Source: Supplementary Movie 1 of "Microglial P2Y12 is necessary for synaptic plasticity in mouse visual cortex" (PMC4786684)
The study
The authors ask whether microglia, the resident immune cells of the brain, take part in the plasticity of adolescent mouse visual cortex that follows closure of one eye (monocular deprivation), and test the microglial purinergic receptor P2Y12 in it.

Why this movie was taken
It is the non-deprived control (no eye sutured) for films of deprived mice. Microglia express GFP (CX3CR1-GFP/+ reporter mouse; grey here, one channel) and were imaged in vivo by two-photon microscopy through thinned skull over binocular visual cortex, layers 1-2, in an anaesthetised (Avertin) critical-period mouse. Single panel, 12 frames, one every 5 min for about 1 h; each is probably a projection of a z-stack. No clock or scale bar is printed; which imaging day is shown is not stated. In-plane shifts may be residual motion of the live animal. Only the microglia are identified by the paper; other bright shapes are not labelled.

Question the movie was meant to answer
What, if anything, do the microglial processes and cell body do over an hour in a mouse with no eye closed?

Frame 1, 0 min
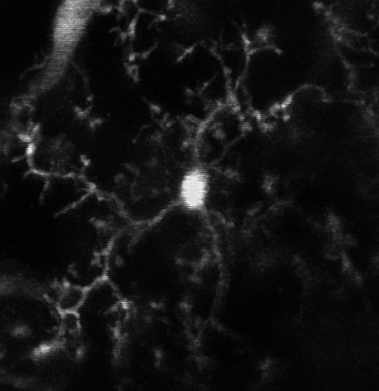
A single microglial cell fills much of the field in a ramified, surveying form: a compact soma sends out a few primary processes that divide repeatedly into thin branches ending in short, knobby twigs. Cytosolic GFP fills the cell, so the thick soma is brightest and the finest twigs are faint, and some probably go undetected. Branches near the field's edges that cannot be traced to this soma probably belong to neighbours, each usually holding its own territory. The broad, smooth, tapering structure nearby is unlabelled; it may be vessel-associated.

In healthy cortex, other work shows that microglial somata stay largely in place while twigs extend and retract over minutes through actin remodelling, sampling synapses and surrounding tissue. P2Y12 senses ADP derived from released ATP and steers processes toward its source, notably at injuries. The study asks whether microglia and this receptor contribute when eye closure reshapes visual circuits; this non-deprived cell supplies the baseline.

At the start, the cell shows no sign of injury-type activation: its branches are long and slender, they spread to several sides, and they do not converge on one target. Apparent closed loops among the distal branches could be overlaps in projection. Motility cannot be judged from one frame.

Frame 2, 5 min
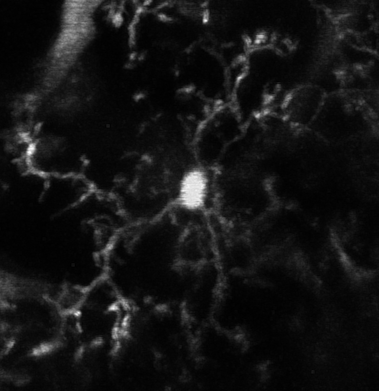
The microglial cell is already surveying: within five minutes it remodels its finest twigs while the soma and main branches hold their positions. The largest gain is on the lower-left branch, where one arm of the terminal fork, faint and thin at the start, builds a bright hook with several near-parallel trailing twigs. The upper branch ends in a crown of short, knobby tips where it had a sparser fork, and the descending process gains a small tuft. In visual cortex, other work describes crown-like endings resembling phagocytic cups, mainly after dark-rearing (PMC2970556); shape alone cannot show that here.

Elsewhere twigs are lost, including a thin spike on the upper arbor. The closed loop against the smooth structure no longer looks complete, while a side twig higher on the same branch bends back to its shaft and makes a second small loop.

Gains and losses occur on several sides at once, so nothing here suggests a pull toward a local ATP/ADP source. Local actin assembly and disassembly at the tips probably drives this. Some faint twigs may instead have entered or left the imaged depth, so single appearances are less certain than the overall turnover.

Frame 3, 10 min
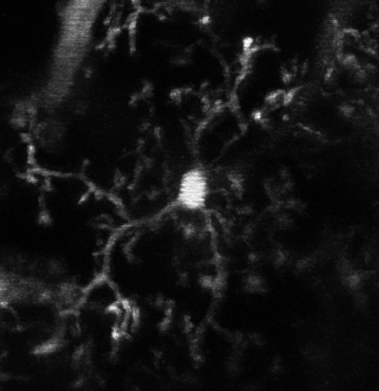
The microglial cell reverses some of its recent extensions while pushing out others, as expected of exploratory sampling. The crown on the upper branch lasts no more than a few minutes as a spread of tips: most are gone, leaving one bright bulb and a thin side arm. Retracting twigs may have pooled their cytosol, and so their GFP, in that bulb. The largest loss is at the far end of the left-hand branch, whose bright tip cluster thins to a narrow, dimmer shaft. The hooked cluster on the lower-left branch persists and splays wider.

Other twigs on the left-hand branch behave oppositely: a hanging twig lengthens and gains a bulbous end, while the oblique spike beside it shortens to a stub. This suggests that each tip's actin is controlled locally rather than by one cell-wide signal. The descending process also shows a clearer fork as its earlier terminal tuft fades.

Faint branches now occupy the previously sparse tissue between the upper and left arbors, though a small depth shift could have revealed some of them. The soma and main branches hold, and the tips still share no target.

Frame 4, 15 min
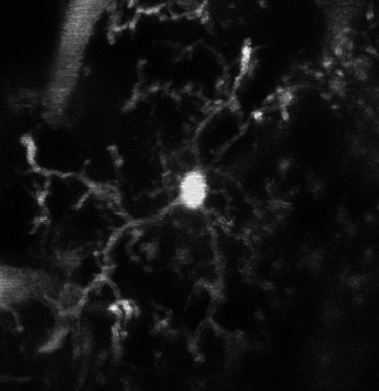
The microglial cell keeps surveying with a fixed soma and scaffold, and its bulbous tips prove to be passing states rather than endpoints. On the left-hand branch, the hanging twig's rounded end gives way to a small forked foot, with a swelling now partway along its shaft. Such bulbs may be places where a tip pauses and rebuilds its actin before branching again.

The outermost twig of that branch does the reverse: its faint distal continuation disappears and the remainder becomes a thick, bright club. The upper branch likewise loses most of its side arm and consolidates into a stout rod. Both fit cytosolic GFP being drawn into fewer, thicker processes, though some arms may have left the imaged depth.

Meanwhile a knobby twig reaches upward from the left-hand branch, and a side arm arches off the descending process. Several faint branches noted between the arbors are already gone. Growth and loss remain balanced by eye, with no common target.

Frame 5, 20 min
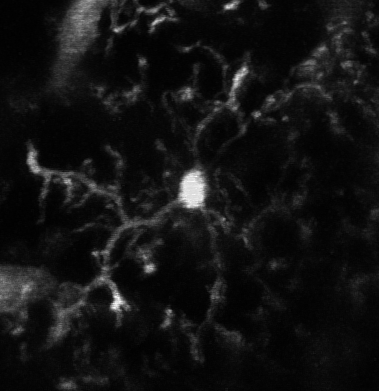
The microglial cell now withdraws its most elaborate terminal on the lower-left branch while sprouting elsewhere. At 15 min that branch ended in a hooked cluster with long trailing twigs; five minutes later it is a compact, bright claw with short prongs. The tip's actin has probably been disassembled or pulled back, with cytosolic GFP gathering in the stump.

The hanging twig on the left-hand branch loses both its forked foot and its mid-shaft swelling, leaving a plain, thin shaft. This weakens my suggestion that bulbs prepare a tip for branching: here the fork did not last. Close beside it, a new twig drops from the same branch, so loss and growth occur on one parent process. The upper rod and outer club also shorten slightly, while a thin arch off the upper branch becomes clearer.

The smooth structure nearby also looks different, so a small depth shift may explain some faint changes. The soma and main branches stay put, and the tips still share no target.

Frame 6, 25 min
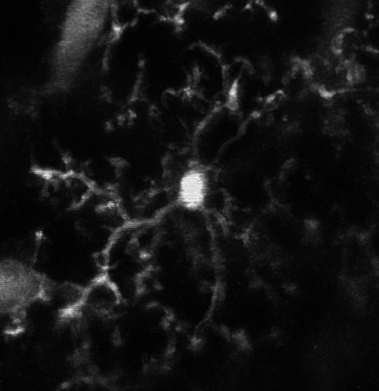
The microglial cell now dismantles several of its thick terminals, showing that these too are short-lived. On the left-hand branch, the upturned outer club is gone and the brightest GFP lies in the horizontal shaft behind it, about two-thirds of a soma diameter nearer the branch's base, as if the tip's cytosol drained back into its parent. Both hanging twigs shrink to faint stubs, including the one that appeared by 20 min, while a short twig rises from the opposite side and a bright stub appears nearer the branch's base.

The lower-left claw loses its prongs and dims to a plain curved end as its sister branch gains a compact, bright tip. Cytosol may be redistributing between them, though a depth change could contribute. The second small loop, on the shaft just above this fork, is at its clearest: its closing strand, which had faded at 10 and 15 min, now reaches the shaft distinctly. A twig folded back onto its parent could make it, as could overlap in projection.

The upper rod narrows to a point, with a thin curved twig near its tip. The soma and main branches hold, and growth still favours no common target.

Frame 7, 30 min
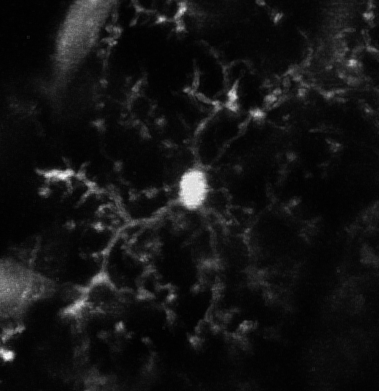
The microglial cell continues to swap one set of terminals for another around a fixed soma and scaffold. On the lower-left branch, the curved arm left by the former claw thins and loses GFP, yet a fine twig now runs sideways from its end. That arm has probably passed from retraction to renewed probing, while its sister keeps its thick, bright tip and gains a short side spike.

The small loop on the shaft above this fork has opened, leaving only a knobbed stub at its upper attachment. A twig that had touched or folded back onto its parent may have retracted, although overlap and a change of depth remain possible.

On the upper branch, a compact tuft resolves into a forked side arm clearly joined to the main process, and the neighbouring rod becomes more angular. The left-hand branch keeps its bright shaft, whose peak has moved a little farther inward, but has few long twigs. The smooth structures nearby also look different, so a depth shift may account for some of the faint changes. Gains and losses still share no target.

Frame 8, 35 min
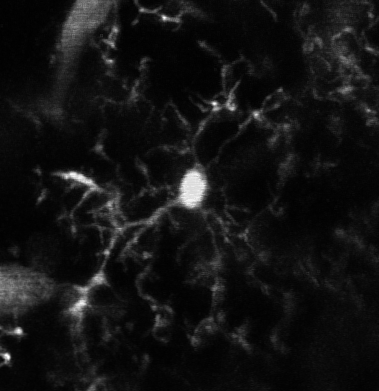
The microglial cell moves its probing back to the left-hand branch, where the short oblique stub has become a long, slender twig with a small forked end. Its bright parent shaft loses its outermost spikes and becomes a smooth, tapering club whose outer end has drawn in, so growth and retraction again share one process. Some cytosol may have moved from shaft to twig, but the shaft stays bright.

On the lower-left branch, the curved arm shrinks to a short spur and its sideways twig all but vanishes, so that renewed probing was brief. The knobbed stub of the shaft loop is reduced to a bead. The upper branch loses the upright prong of its forked side arm, leaving thinner prongs and a bright base. The largest loss is on the neighbouring upper-right branch, where a knobby tuft beyond the bright node disappears and a slender fork remains.

Many scattered knobs now resolve into continuous threads as the view sharpens, so some knobby tips I described earlier were probably blurred twigs, and not every new thread is growth. The soma and scaffold hold, with no shared target.

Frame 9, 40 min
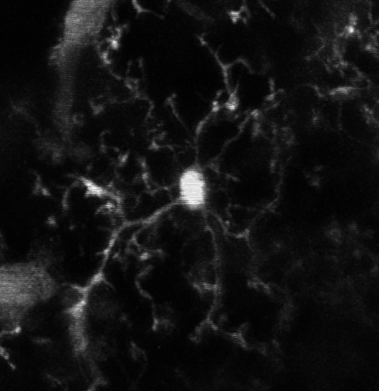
The microglial cell pulls its left-hand club back toward the soma while keeping a probe at its far end. The long bright shaft becomes a short, angular wedge with only a faint thread beyond it, and its brightest point lies a little over half a soma diameter farther in than five minutes earlier. Cytosol has probably flowed proximally as the tip's actin was dismantled. The slender forked twig from 35 min no longer holds its course; a hooked twig now hangs farther out, either the same twig swung outward or a replacement. Fine side twigs near the base of this branch are also lost.

Elsewhere, the upper branch loses its side prongs but keeps a long Y-shaped extension, now traceable almost continuously to its tip. The descending process trades its rounded terminal for a slender fork and shows a clearer side arm.

The broad, diffuse signal below the lower-left terminal brightens, but a depth shift or vessel-associated structure could explain it. The soma and primary branches hold; the outer part of the left-hand branch, thick and bright until 20 min, has not. No target is shared.

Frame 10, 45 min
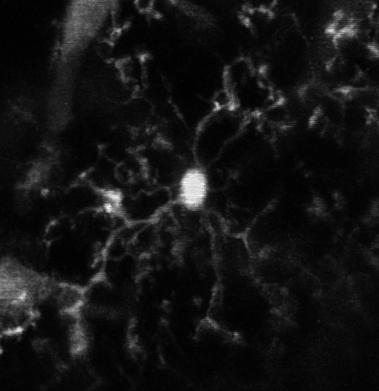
The microglial cell draws its left-hand branch in further while casting a longer probe from the same place. The wedge seen at 40 min is now a bulky, bright mass about one soma diameter from the branch's base, with a thin arm still leading outward to a small fork. Since 15 min the brightest point has come inward by about three soma diameters in successive steps, which fits one mass of cytosol being withdrawn as the outer actin is dismantled. The small tuft beside it appears to have sent out a long, arched twig with a hooked, forked end, although its middle is faint and it could have joined a thread that was already there.

The upper branch loses the longer arm of its Y, and the other arm thickens into an arch near the tips of the neighbouring branch. Even this well-traced extension was temporary. The descending process loses its side arm and part of its fork. Fine twigs become denser beneath the trunk joining the soma to the left-hand and lower-left branches.

New bright threads across the smooth structure at lower left may be a neighbour's processes or a depth change. The soma and primary branches hold; turnover remains local, without convergence.

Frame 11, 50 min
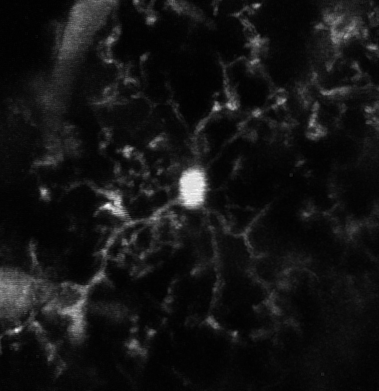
The microglial cell withdraws the long arched probe it showed at 45 min, leaving a short, bright hook on the left-hand branch. A reach that spanned a wide patch of tissue thus lasted only minutes, although it may partly have been a separate thread that left the imaged depth. The bulky mass behind it opens into two thick prongs, one of them this hook and the other continuing into the thin outer arm, which has lost its small fork. Cytosol is probably being reshaped into new bases for probing, so the earlier inward flow need not mean the branch is being dismantled.

The upper branch's arch thins to a slender fork, one arm meeting a bright knotted cluster that may belong to a neighbour; contact cannot be told from overlap. The descending process's terminal fork shrinks to two bright beads barely joined. A short upright twig appears beside the smooth structure, with no traceable parent.

The soma and scaffold hold, and the tips still share no target.

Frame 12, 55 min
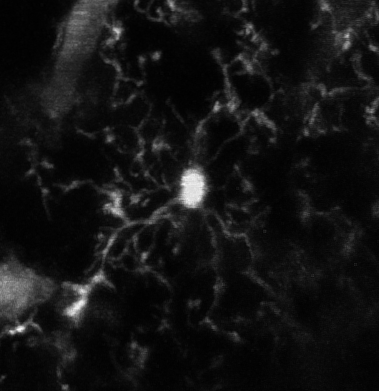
The microglial cell ends the hour still surveying, with its soma and primary branches where they began. The left-hand branch loses its bright hook, leaving a blunter, dimmer base, while its thin outer arm thickens, lengthens slightly and ends in a small fork again. Some cytosol may be moving outward as that tip's actin rebuilds. The branch is being re-extended as a thin arm; its thick outer part has not returned. The branch to the right of the soma loses most of its upward arm.

The lower-left terminal is a compact, bright club with one side arm, brighter than before. The broad, diffuse band below it loses about two-thirds of its signal. That band was as smooth as the nearby structures that may be vessels, so it may have left the imaged depth rather than contracted into the club.

The upper branch gains a rounded tip on one arm, and its neighbour's end becomes a stout, bent terminal. The descending process's two beads are again joined by a thread, so blur probably exaggerated the shrinkage I described.

Across the hour, local turnover without convergence fits baseline surveillance; this movie alone cannot test P2Y12's role.

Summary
This microglial cell surveys its territory by rebuilding fine branches on lasting primary trunks. Between 5-min frames it keeps only about half of its detected process area, and from 0 to 55 min about a quarter, mostly the trunks. Area gained and lost over the hour is nearly equal. Local actin assembly and disassembly probably drives the twigs.

Neighbouring tips behave independently. At 10 min one twig on the left-hand branch lengthens as the twig beside it shortens. That branch loses its outer club at 25 min, sends out a slender twig at 35 min, draws in to a wedge at 40 min, and re-extends only a thin outer arm by 55 min. The lower-left branch builds a hooked cluster by 5 min, reduces it to a claw at 20 min and a spur by 35 min, while its sister arm holds a bright tip from 25 min. The upper branch swaps rods, tufts and forks.

In other work, microglial processes in juvenile visual cortex contact synaptic elements (PMC2970556). P2Y12 directs processes toward damage, while blocking it leaves baseline surveillance unchanged (PMC5783715). Here no shared target appears.

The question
In this non-deprived mouse, the microglial processes remodel continually while the cell body neither migrates (it shifts by less than a tenth of its diameter) nor obviously changes shape. Every interval shows turnover: 0 and 5 min establish it, 25–45 min show withdrawal and new probing on one branch, and 55 min shows the same soma and trunks. Processes do not gather as they do around the wound in the paper's laser-ablation film.

The movie answers the question clearly for soma stability and process motility, but only partly for rates or net territory. The lower-left smooth structure brightens several-fold over the hour, so the imaged depth probably shifted slowly; depth and focus changes mimic gains and losses, and 5-min sampling misses brief events. It is one anaesthetised cell, and effects of anaesthesia on microglia depend on the agent (PMC6513965). It cannot show effects of deprivation, synaptic contact or P2Y12's role.

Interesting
1. The left-hand branch's brightest part moves toward the branch's base at every step from 15 to 45 min, from about four soma diameters away to one. Such regular progress favours one retracting mass of cytosol, though separate swellings could form in turn. I am confident of the movement, less so of the cause. Faster volumetric imaging with an actin reporter and a membrane label would distinguish them.

2. Primary trunks persist while tips turn over, and a secondary branch can lose its thick outer part within half an hour. Thicker microglial processes contain actin and microtubules, fine ones mainly actin (reviewed in PMC13137944), so microtubules may stabilise the trunks. I am confident of the contrast; the mechanism here is a guess. Labelling both polymers, or locally perturbing each, would test it.

3. A twig on the lower-left shaft forms an apparent small loop that is closed at 5 min, faint at 10–15 min, clearest at 25 min and open from 30 min. It could touch its parent for many minutes and then retract, but overlap remains likely; my confidence is low. A separate loop against the smooth structure, incomplete by 5 min, may partly be that structure's rim. Full z-stacks with vascular dye and a synaptic label would show what each contacts.

